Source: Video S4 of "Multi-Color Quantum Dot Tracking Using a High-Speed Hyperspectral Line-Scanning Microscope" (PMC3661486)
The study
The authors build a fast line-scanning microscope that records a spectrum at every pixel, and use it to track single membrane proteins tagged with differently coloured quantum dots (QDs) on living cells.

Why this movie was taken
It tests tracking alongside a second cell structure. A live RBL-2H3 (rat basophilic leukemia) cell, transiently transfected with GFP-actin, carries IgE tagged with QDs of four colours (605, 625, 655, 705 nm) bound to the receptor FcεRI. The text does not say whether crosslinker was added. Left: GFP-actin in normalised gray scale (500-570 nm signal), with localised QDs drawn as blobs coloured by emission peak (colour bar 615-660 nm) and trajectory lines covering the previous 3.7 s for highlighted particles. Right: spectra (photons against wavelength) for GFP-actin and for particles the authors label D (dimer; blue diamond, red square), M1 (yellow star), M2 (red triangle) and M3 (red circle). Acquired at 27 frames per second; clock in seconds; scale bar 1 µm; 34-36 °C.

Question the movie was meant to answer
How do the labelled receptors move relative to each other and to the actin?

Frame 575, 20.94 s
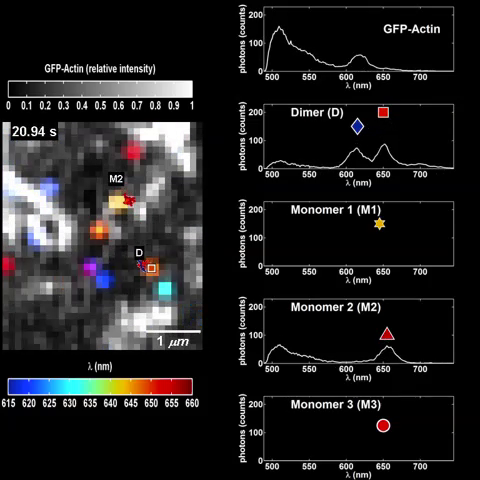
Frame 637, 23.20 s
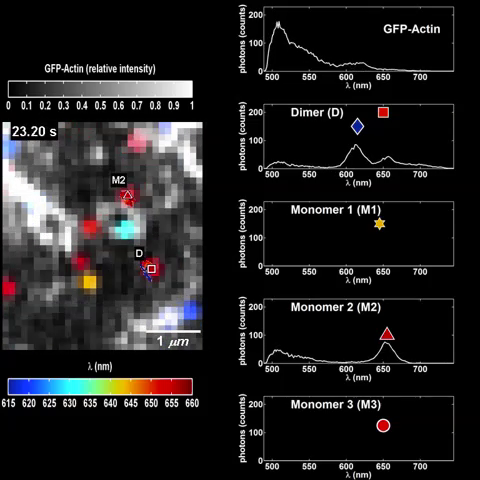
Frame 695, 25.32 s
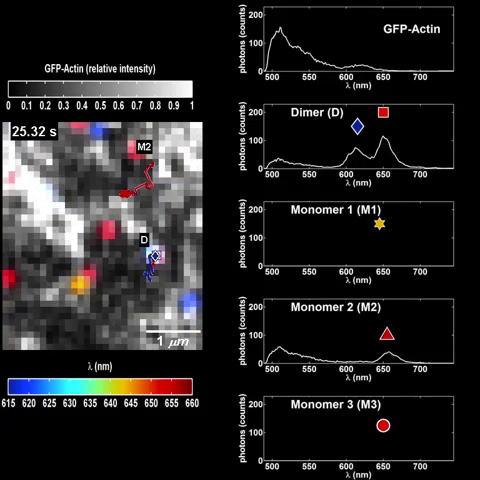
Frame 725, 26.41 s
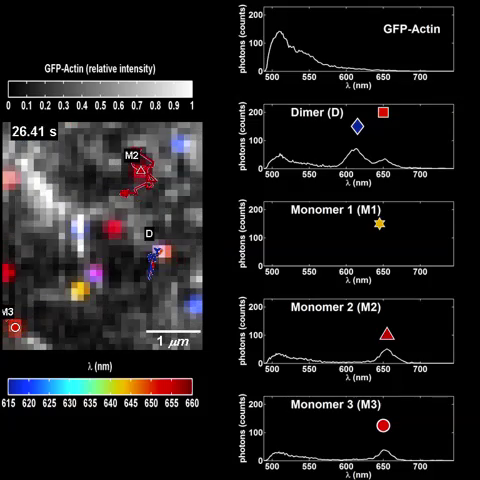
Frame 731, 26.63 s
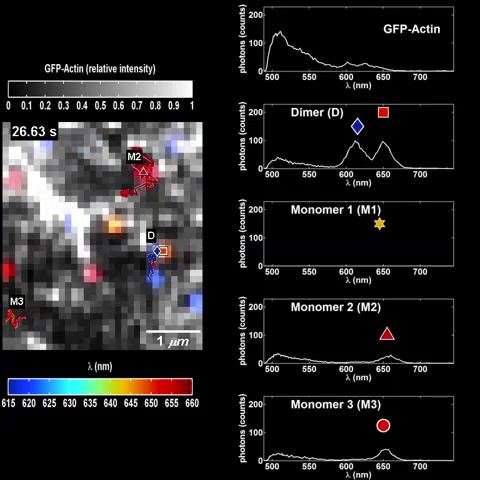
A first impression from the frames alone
A confined FcεRI switches abruptly to fast movement after more than 20 s at one site. Seen: M2 stays within a few tenths of a micrometre from about 1 to 24.6 s, while nearby actin streaks form, swing aside and fade. It then leaves, moving about 0.7 µm in under half a second, and its old site is empty. A similarly emitting neighbour is still separately visible at 24.88 s, so the first part of the escape is not an identity swap. Known: in other work on these cells, actin bundles transiently confine receptors, and crosslinking slows them. Inference: so sharp a release after so long a hold fits one bond breaking (unlabelled partner, scaffold, coated pit) or a fine barrier opening, better than gradual weakening of a corral. The visible diagonal bundle faded a few seconds earlier, so it was not the immediate gate.

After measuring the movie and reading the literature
A held IgE receptor abruptly starts moving
In one movie, one quantum-dot-tagged IgE receptor stayed within about a quarter of a micrometre for at least 17 seconds and then switched within about a tenth of a second to ordinary membrane diffusion, a change the authors themselves mention; why it was released is untested.

The event is real, it is one event, and the authors already noted it; its cause is untested. Receptor M2 sits almost still in the upper middle of the field and then moves freely. Read from its moving label, 95% of positions from 7.5 to 24.6 s lie within 0.23 µm of the median. It then covers 0.46 µm by 24.88 s and 0.66 µm by 25.03 s. A change-point test puts the switch at 24.66 s, with diffusion rising from about 0.006 to 0.096 µm²/s. The likelihood gain is 97, against at most 7 in tracks simulated with constant mobility; dimer D, tested in the same way, shows no change. Using only steps before 24.93 s, the gain still exceeds the null, but on four steps.

Identity deserves care. A second red spot, N, stays visible in its own place through 24.88 s, so the onset is not a swap with N. From 24.95 to 25.32 s one red spot remains in the area, M2's marker disappears while a red spot sits beside it, and the track resumes at N's old site. Linking uses distance and emission peak, and these particles share a colour. The later wandering, and the slow phase after 33 s, may therefore mix receptors.

What let go cannot be decided. The escape is compatible with ordinary diffusion and needs no pull, though it is at the fast end (about 6%). The first reader thought the fading actin bundle unimportant; the pixels are more equivocal. Actin on the east side, where M2 left, fell from 179 to 62 grey levels between 16 and 24 s, so the way cleared shortly before the exit. Yet M2 was equally confined at 9-11 s, before that bundle formed, and did not loosen as it faded. The north side could not be measured, and the held site itself moved about 0.3 µm over ten seconds. I infer a tether or very small trap (about 50%) over a corral opening (about 33%). 'One bond breaking' goes beyond the data: no partner was imaged and crosslinker state is not given.

The source says a monomer changes 'from relatively immobile (red triangle, top) to relatively mobile (red triangle, bottom)', and Figure 6 shows both states. Stop-and-go motion of quantum-dot-labelled receptors is known elsewhere, for example EGFR. S3 and S5, sampled as stills, give no clear repeat. What is added is timing for one known event, so interest is low.

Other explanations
1. Actin corral opening, about 33%. For: grey level in the east sector, where M2 left, fell from 179 at 15-17 s to 86 at 22-23 s and 62 at 24 s; the first reader's 'not the immediate gate' is too strong. The authors name corralling for M2 later. Against: E sector 42-47 at 7-13 s with M2 already held; no gradual expansion. Mesh finer than the 0.116 µm pixel cannot be excluded.
2. Identity swap at departure (M2 goes dark, another QD655 moves), about 8%. For: QDs blink, colours are shared, extra spot at 24.81 s. Against: N separately visible to 24.88 s and M2's positions are continuous.
3. Identity swap after 24.95 s, about 35-40% (separate question, not part of the sum). It would affect the later wandering and the post-release D, not the onset.
4. QD stuck to glass or debris, then detaching, about 7%. Not excluded.
5. Drift, focus or stage jump, under 2%: D and fixed spots do not jump.

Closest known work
Nearest, opened: PMC3661486 (source). Same particle and same transition stated; left as new are only timing, dwell and change-point numbers for that one event.
PMC3857351 (opened in passages): QD-labelled EGFR alternates between diffusion and stalls (D about 0.01 µm²/s when semi-stationary). Same kind of stop-and-go; different receptor, mostly sub-second pauses.
PMC12687437 (opened in passages): FcεRI membrane review; passages read concern ensemble immobilisation after antigen, not single-receptor release.
PMC2768823 (abstract opening only): hidden Markov analysis of LFA-1 diffusion states read as cytoskeletal interaction; different receptor.
PMC6514008, PMC3979375 (abstracts only): mobile and immobile states of QD-tracked opioid receptor; A2A mobility switch.
PMC3022440 (Andrews et al. 2008, actin restricts FcεRI diffusion; not opened, id from a reference list): same receptor; whether it shows sudden release was not checked.

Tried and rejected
- Red-blob check of the old site: the drawn trajectory gives a constant peak there, so it is uninformative; emptiness judged from stills only.
- Spectral separation of M2 from N: spectrum updates only every few frames and N has no panel; no identity test.
- Shared drift with D as evidence of a cortical anchor: position r=0.76 in x but -0.22 in y, increments r=0.01 and -0.01; rejected.
- Label tracking before 7 s (M1 overlap) and after 26.5 s (matches to M3's label): restricted or filtered by jump size. Step lists omit unmoved labels and jumps above 1.2 µm, which affects D slightly.
- Stage jump at release: rejected.
- Not run, cannot be run here: analysis of raw localisations, dwell-time distributions, actin or clathrin perturbation.
- Literature searches found no direct report of single FcεRI release; open-access titles and abstracts only.

